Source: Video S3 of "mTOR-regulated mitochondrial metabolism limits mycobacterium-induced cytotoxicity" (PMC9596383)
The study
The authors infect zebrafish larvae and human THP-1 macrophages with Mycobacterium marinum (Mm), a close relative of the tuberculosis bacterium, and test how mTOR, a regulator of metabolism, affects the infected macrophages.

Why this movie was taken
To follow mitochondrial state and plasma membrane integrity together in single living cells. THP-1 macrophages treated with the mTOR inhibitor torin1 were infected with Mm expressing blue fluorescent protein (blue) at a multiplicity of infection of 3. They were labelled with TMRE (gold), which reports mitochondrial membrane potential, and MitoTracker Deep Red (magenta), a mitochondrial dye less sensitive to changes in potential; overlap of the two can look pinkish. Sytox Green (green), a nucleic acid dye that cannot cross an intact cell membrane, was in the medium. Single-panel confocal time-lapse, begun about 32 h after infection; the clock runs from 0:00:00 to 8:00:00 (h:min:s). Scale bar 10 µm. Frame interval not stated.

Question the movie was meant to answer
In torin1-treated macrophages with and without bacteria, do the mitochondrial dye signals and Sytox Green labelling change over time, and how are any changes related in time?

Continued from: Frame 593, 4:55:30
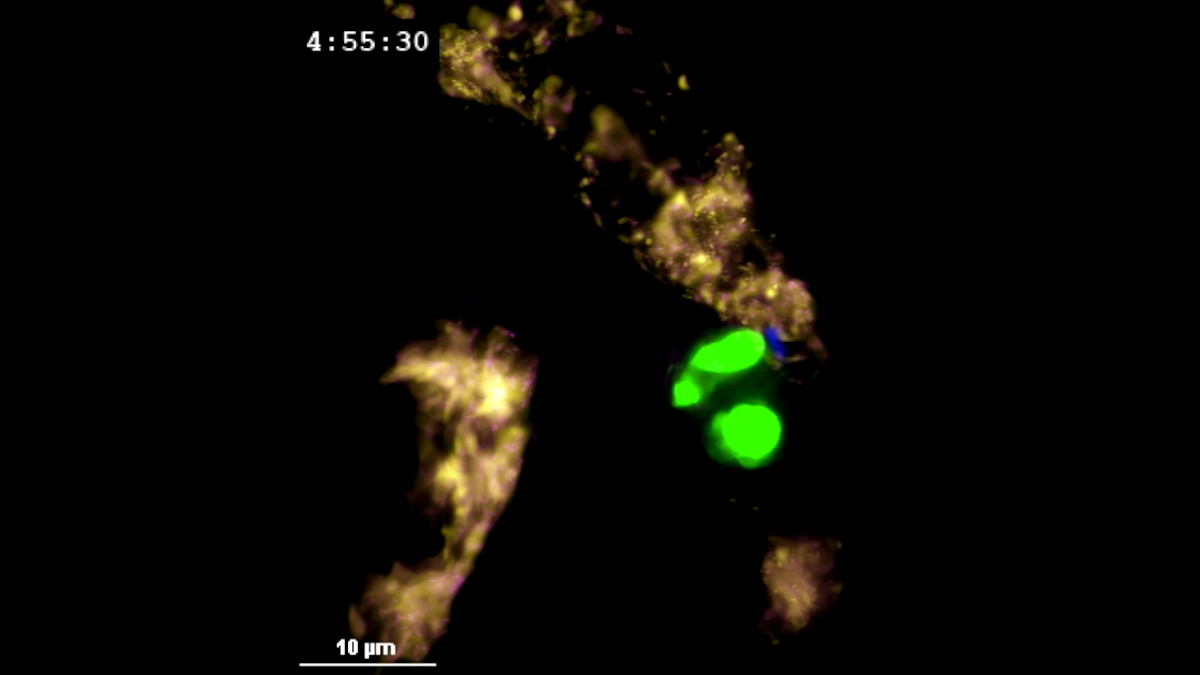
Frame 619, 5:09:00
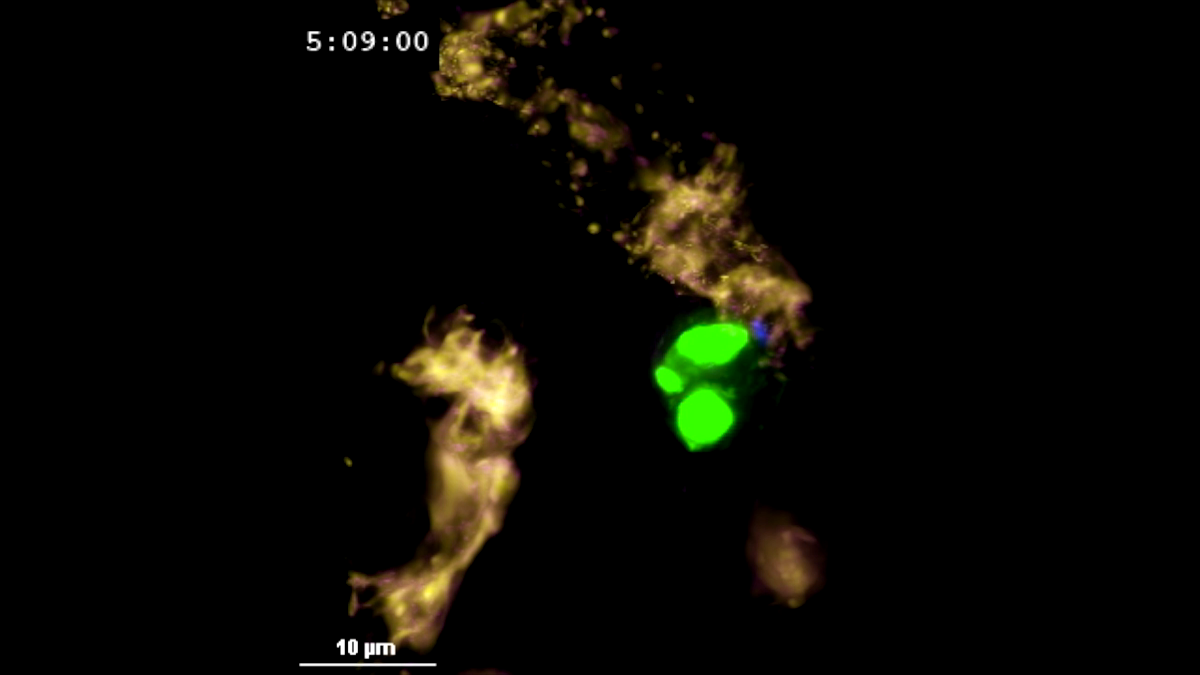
The ruptured macrophage persists as a loose, permeable corpse, with no sign that its neighbour has engulfed it. Its Sytox-labelled bodies turn and slide past one another. The smaller one enlarges and shrinks repeatedly, which fits lobes tilting through the focal plane better than DNA condensing or breaking down. Fainter, wispy Sytox signal around them fills a rounded outline, so the dye probably also binds cytoplasmic RNA or some leaked DNA, though out-of-focus light from the bright nucleus contributes. The remains still hold together.

Mm shifts with the corpse and stays at its edge, so it is probably still attached or enclosed in debris. The spread cell's tip keeps contact, and by 5:09 its mitochondria lie around the bacterium again, but this contact comes and goes, so transfer is not shown.

That cell keeps its TMRE despite touching the corpse for over ten minutes. The elongated cell also stays charged while its mitochondria draw into longer strands around a small hollow, and the small cell, now blurred, retains TMRE. None admits Sytox.

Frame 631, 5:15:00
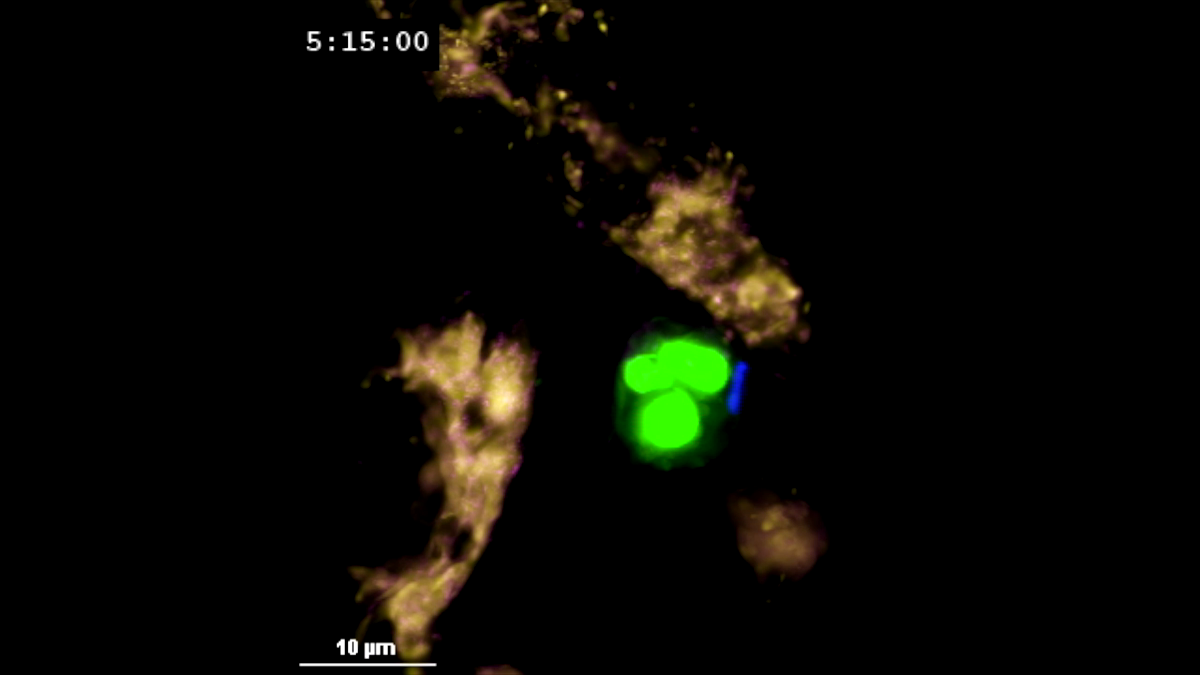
The dead macrophage keeps its Mm as the bacterium moves clear of the living neighbour's mitochondria, which weakens the idea that the spread cell was taking it up. That cell's mitochondria surround Mm at 5:09, but by 5:15 the bacterium lies clear of them, a rod nearly 4 µm long along the corpse's rim. Mm is probably still held by corpse membrane or debris. The contact itself is not broken, for the neighbour's mitochondria stay within about 0.3 µm of the corpse's edge throughout.

Mm itself shows no clear Sytox labelling, so its envelope is probably intact although the host has ruptured.

The smaller nuclear body broadens and joins its larger neighbour by 5:12, supporting connected lobes of one nucleus. Faint Sytox signal around them now fills a knobbly outline about 9 by 11 µm, close to the earlier swollen shell, so the corpse has leaked without collapsing.

The neighbours rearrange their mitochondria, keep TMRE and exclude Sytox.

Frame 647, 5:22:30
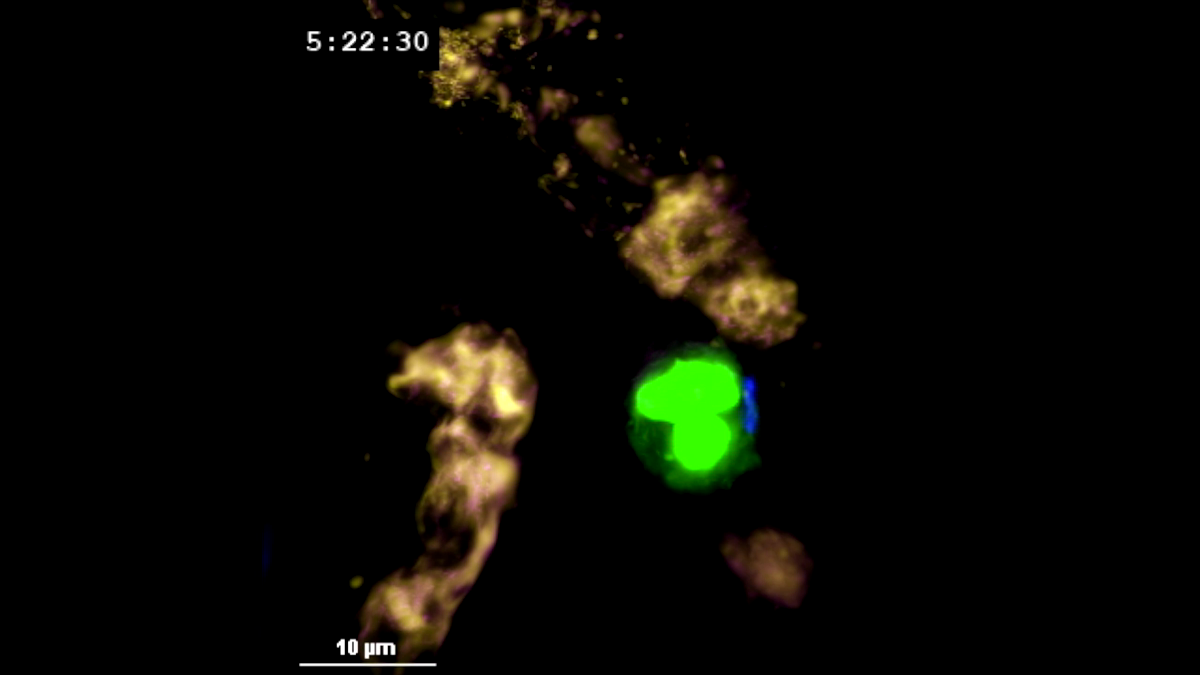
The dead macrophage remains a permeable but cohesive corpse, nearly 50 minutes after its rupture was first seen. Its Sytox-labelled nuclear bodies separate at 5:18, overlap as one mass by 5:19:30 and show three joined lobes at 5:22:30. Such rapid reversals fit a lobed nucleus turning inside the remains better than progressive DNA breakdown, although the very bright signal hides the boundaries between lobes. Fine Sytox-labelled strands around them stay within an outline of about 9.5 by 11 µm. They are probably RNA-rich cytoplasmic remnants or thin DNA strands, still held by residual membrane and cytoskeleton.

Mm stays at the corpse's rim. Part of it overlaps a nuclear lobe at 5:18 but is again free of Sytox by 5:21, so this was overlap, not dye entering the bacterium.

The spread cell's mitochondria gather into two rounded clusters with small hollows, and the elongated cell's draw into thicker loops. Both cells and the small one keep TMRE and exclude Sytox; no uptake of the corpse or Mm is visible.

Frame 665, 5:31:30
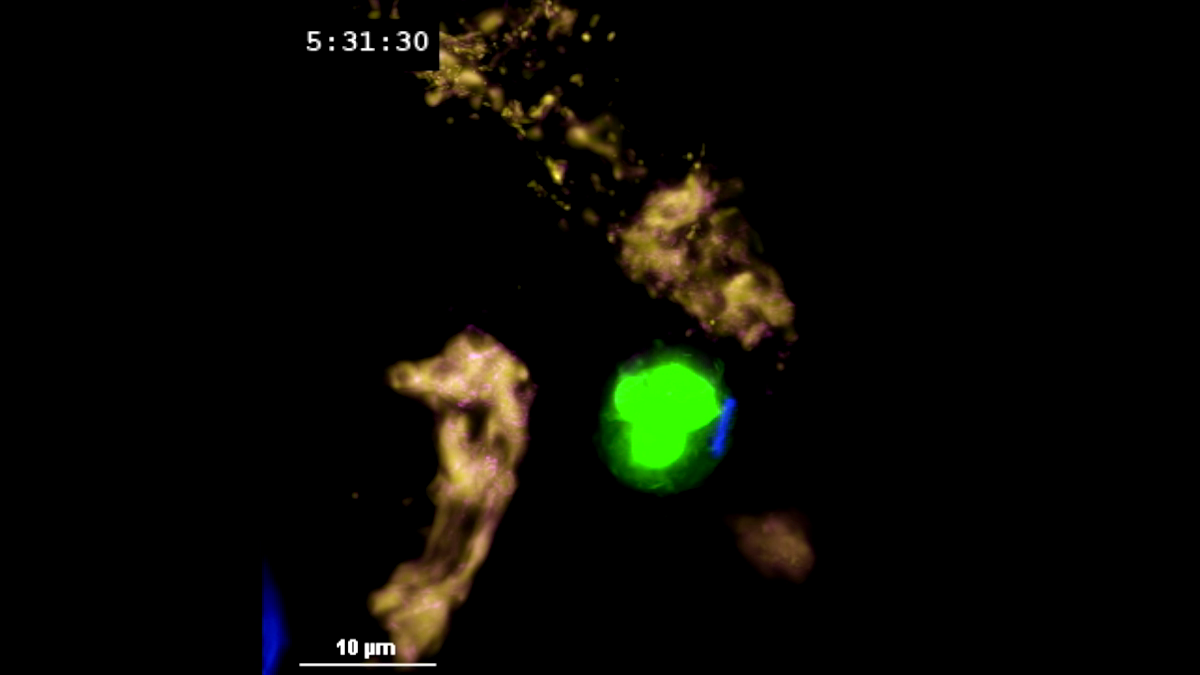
The dead macrophage has settled into a stable, permeable corpse, nearly an hour after rupture was first seen. Its three nuclear lobes now stay joined throughout, two broad and one rounder, with only small changes in overlap. This supports one multilobed nucleus still held together and shows no progressive fragmentation. The fainter Sytox-labelled shell keeps its size, about 10 by 11 µm, so the remains are neither dispersing nor shrinking.

Mm and corpse drift about 2 µm together, and the rod tilts only slightly along the rim. It is therefore probably bound to, or trapped in, corpse material. Thin mitochondrial strands in the spread cell's tip reach toward the corpse at 5:24 but are withdrawn by 5:25:30, without visible uptake.

The spread cell's two mitochondrial clusters merge and lose their distinct hollows, while the elongated cell forms parallel strands along its narrow part. Both stay charged and exclude Sytox, so the lytic death still has no visible effect on them. A Mm clump enters view at 5:31:30, several micrometres from the elongated cell's mitochondria.

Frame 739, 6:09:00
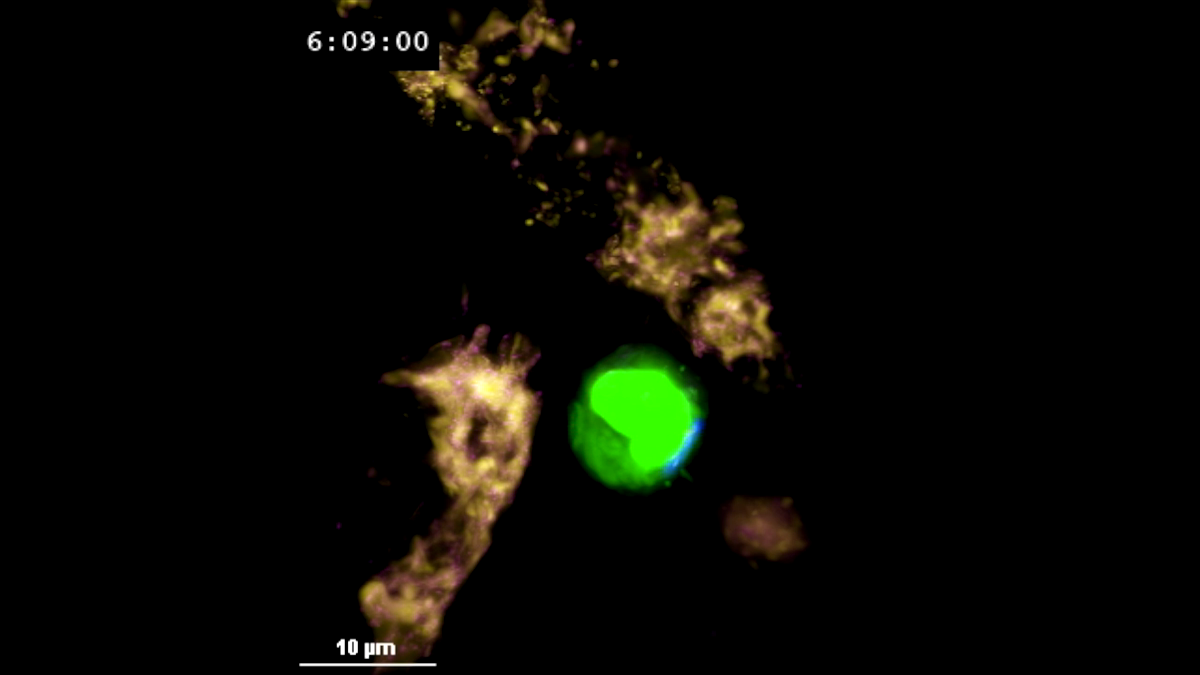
The dead macrophage is still a cohesive, permeable corpse over 90 minutes after rupture was first seen, and Sytox Green keeps building up outside its nucleus. The patchy shell becomes a more even haze, about a fifth brighter, but stays about 10 µm across, probably as dye binds residual RNA or DNA leaking from the nucleus. The three lobes merge into a bean-shaped mass whose brightest area does not grow, at about 36–40 µm², so tilting or signal saturation explains the change better than nuclear swelling.

Mm stays fixed along the rim. From about 5:55 part of the rod, and by 6:09 most of it, overlaps Sytox signal. The brightening shell could explain this, but dye entering a damaged bacterium is now possible, so my earlier inference of an intact envelope is less secure.

The spread cell's mitochondria separate again into two masses joined by a narrow waist, and the elongated cell extends fine, MitoTracker-weighted mitochondrial projections from its broad end. Both cells and the small one retain TMRE and exclude Sytox, so neither depolarization nor rupture has spread, and no uptake of the corpse is visible.

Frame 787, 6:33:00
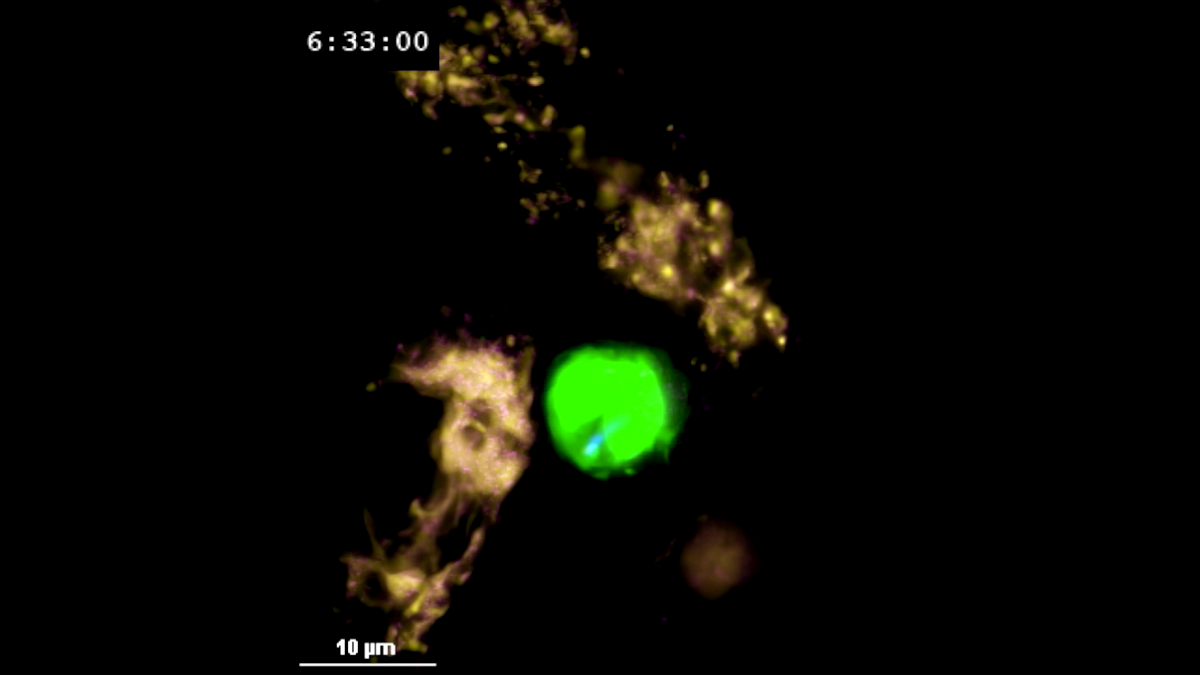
The dead macrophage stays whole for most of this interval, then abruptly turns and shifts as a unit. Until about 6:30 its bean-shaped nuclear mass keeps nearly the same area, about 36–38 µm², inside a shell still about 10 µm wide that brightens only slightly, so Sytox loading is approaching a plateau. Between 6:28:30 and 6:33 the corpse moves about 2.5 µm toward the elongated cell, and saturated signal fills most of its outline. That jump more likely reflects a changed viewing angle than sudden nuclear expansion.

Mm swings from the rim to lie across the lower part of the corpse, so it is carried with the remains. Sytox signal over the rod stays raised at 6:24, but the shell around it is bright too, so dye in the bacterium and overlap with the corpse cannot be told apart.

The elongated cell could be pulling the corpse by unlabelled membrane, but passive rolling is equally possible and no engulfment is visible. Its narrow end opens into separate mitochondrial strands, while the spread cell's mitochondria become more beaded. Both neighbours and the small cell retain TMRE and exclude Sytox.

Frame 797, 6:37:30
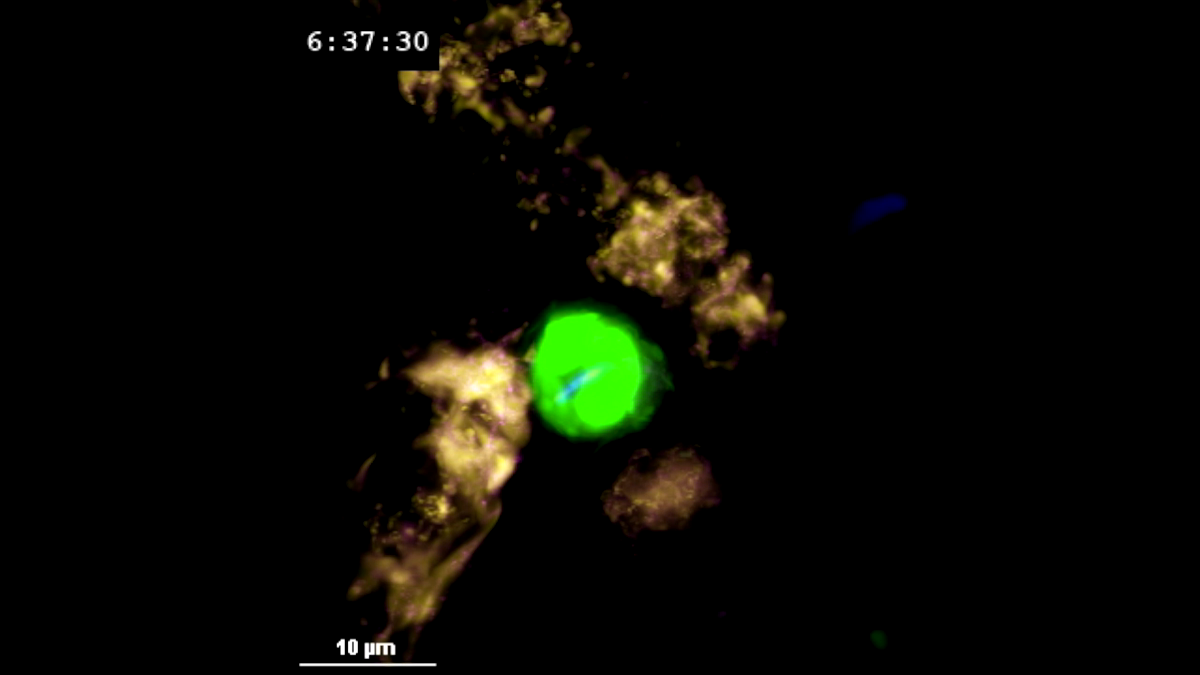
The corpse and the small living macrophage now shift in nearly the same direction, bringing the dead cell against the elongated macrophage. The corpse moves another 3 µm and the small cell, a blurred ball at 6:33, about 6 µm in 4.5 minutes, flattening into an irregular body about 8 µm wide in which fine mitochondrial threads come into focus. Their centres end about 10 µm apart, as at 6:28:30, so this is no clear approach to the corpse. The two may be linked by unlabelled membrane, or medium flow may carry both. The resolved, TMRE-positive threads show that the small cell is alive and charged.

The corpse closes the last micrometre to the elongated cell. Mitochondria of that cell now line the contact, and by 6:37:30 a thin, MitoTracker-weighted projection reaches along the corpse's edge. This fits active pulling or early engulfment, but no enclosing cup is visible.

Mm travels with the corpse and lies in the cleft between nuclear lobes, so the two-lobed nucleus is still intact. A separate Mm clump passes beyond the spread cell, whose tip gains a small mitochondria-free hollow. All three neighbours keep TMRE and exclude Sytox.

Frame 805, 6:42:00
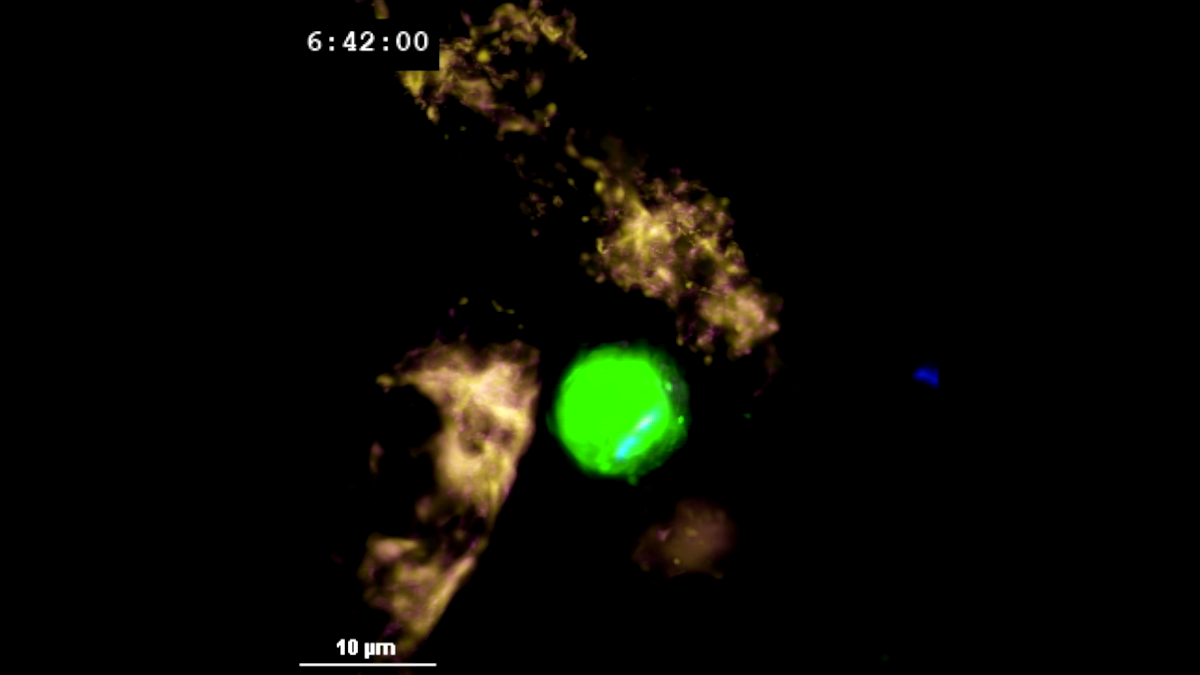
The corpse breaks contact with the elongated macrophage without being engulfed. That cell's thin mitochondrial projection is gone by 6:39, and by 6:42 the dead cell has moved about 2.5 µm further away, leaving a gap between its remains and the neighbour's mitochondria. An unlabelled membrane tether could still bridge it.

The small cell moves back about 4 µm in nearly the same direction, mostly in the same three minutes, and blurs again, while its distance from the corpse stays near 10 µm. The two therefore reverse together, as they advanced. The small cell may be joined to the corpse, or medium flow may carry both loosely attached bodies.

Mm turns with the remains, from the nuclear cleft to the side facing away from the elongated cell. The cleft disappears under saturated Sytox signal, probably because the nucleus has tilted. Tiny Sytox-positive specks appear at the corpse rim and just beyond, possibly shed nucleic acid or debris.

The spread cell's mitochondria become more granular and close the hollow in its tip. All three living cells retain TMRE and exclude Sytox.

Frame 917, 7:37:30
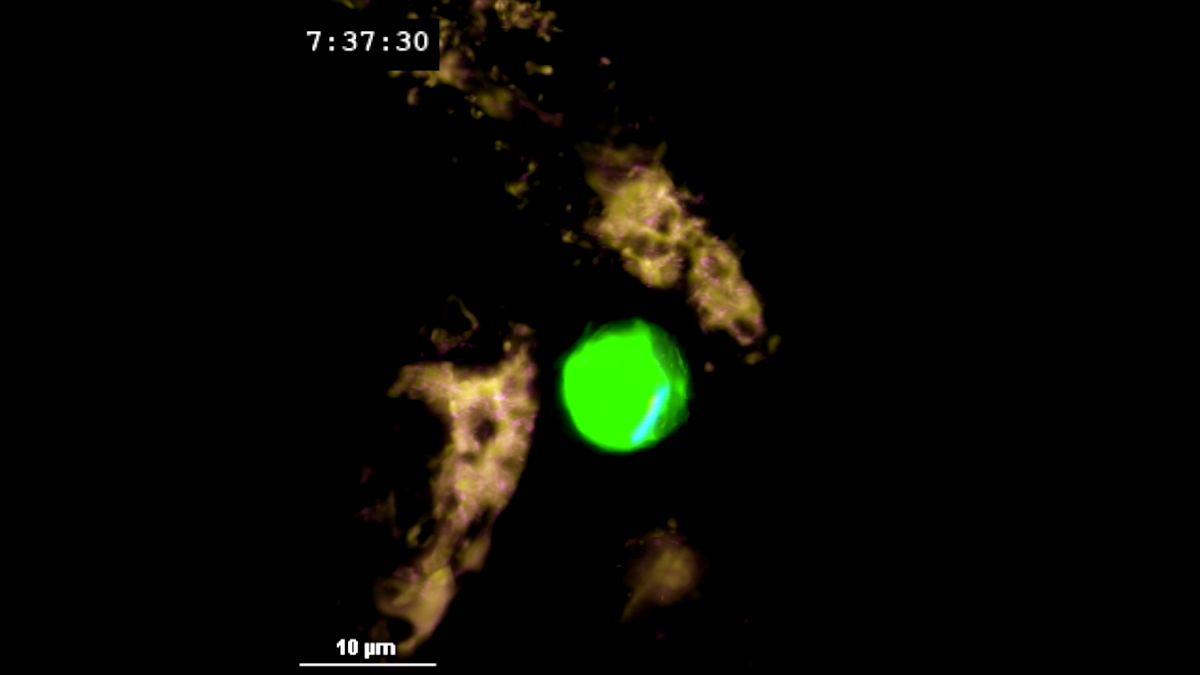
The dead macrophage persists as a cohesive, permeable corpse three hours after rupture was first seen, and no neighbour engulfs it. Sytox signal still saturates an 8 µm nuclear mass, whose edge facing Mm looks flatter. Fine Sytox-labelled strands cross the fainter shell beyond it, probably leaked DNA or RNA-rich cytoplasmic remnants. Mm stays along that boundary as the corpse drifts only 1–2 µm, so it is probably trapped in the remains. Its overlap with Sytox cannot show whether dye has entered it.

The spread cell briefly probes the corpse. At 7:13:30 its tip sends a thin, TMRE-positive mitochondrial thread to the corpse's edge, and the thread is gone 90 seconds later, with no uptake. The small cell comes slightly nearer the corpse by 7:00, then moves away to about 14 µm between centres. This independent movement weakens my suggestion that it was joined to the corpse.

The spread cell's mitochondria change from fine granules into two dense clusters with small hollows, while the elongated cell's form a network around a persistent hollow. All three living cells retain TMRE and exclude Sytox. Depolarization and rupture therefore remain confined to the visibly infected cell, although one death cannot establish that Mm caused them.

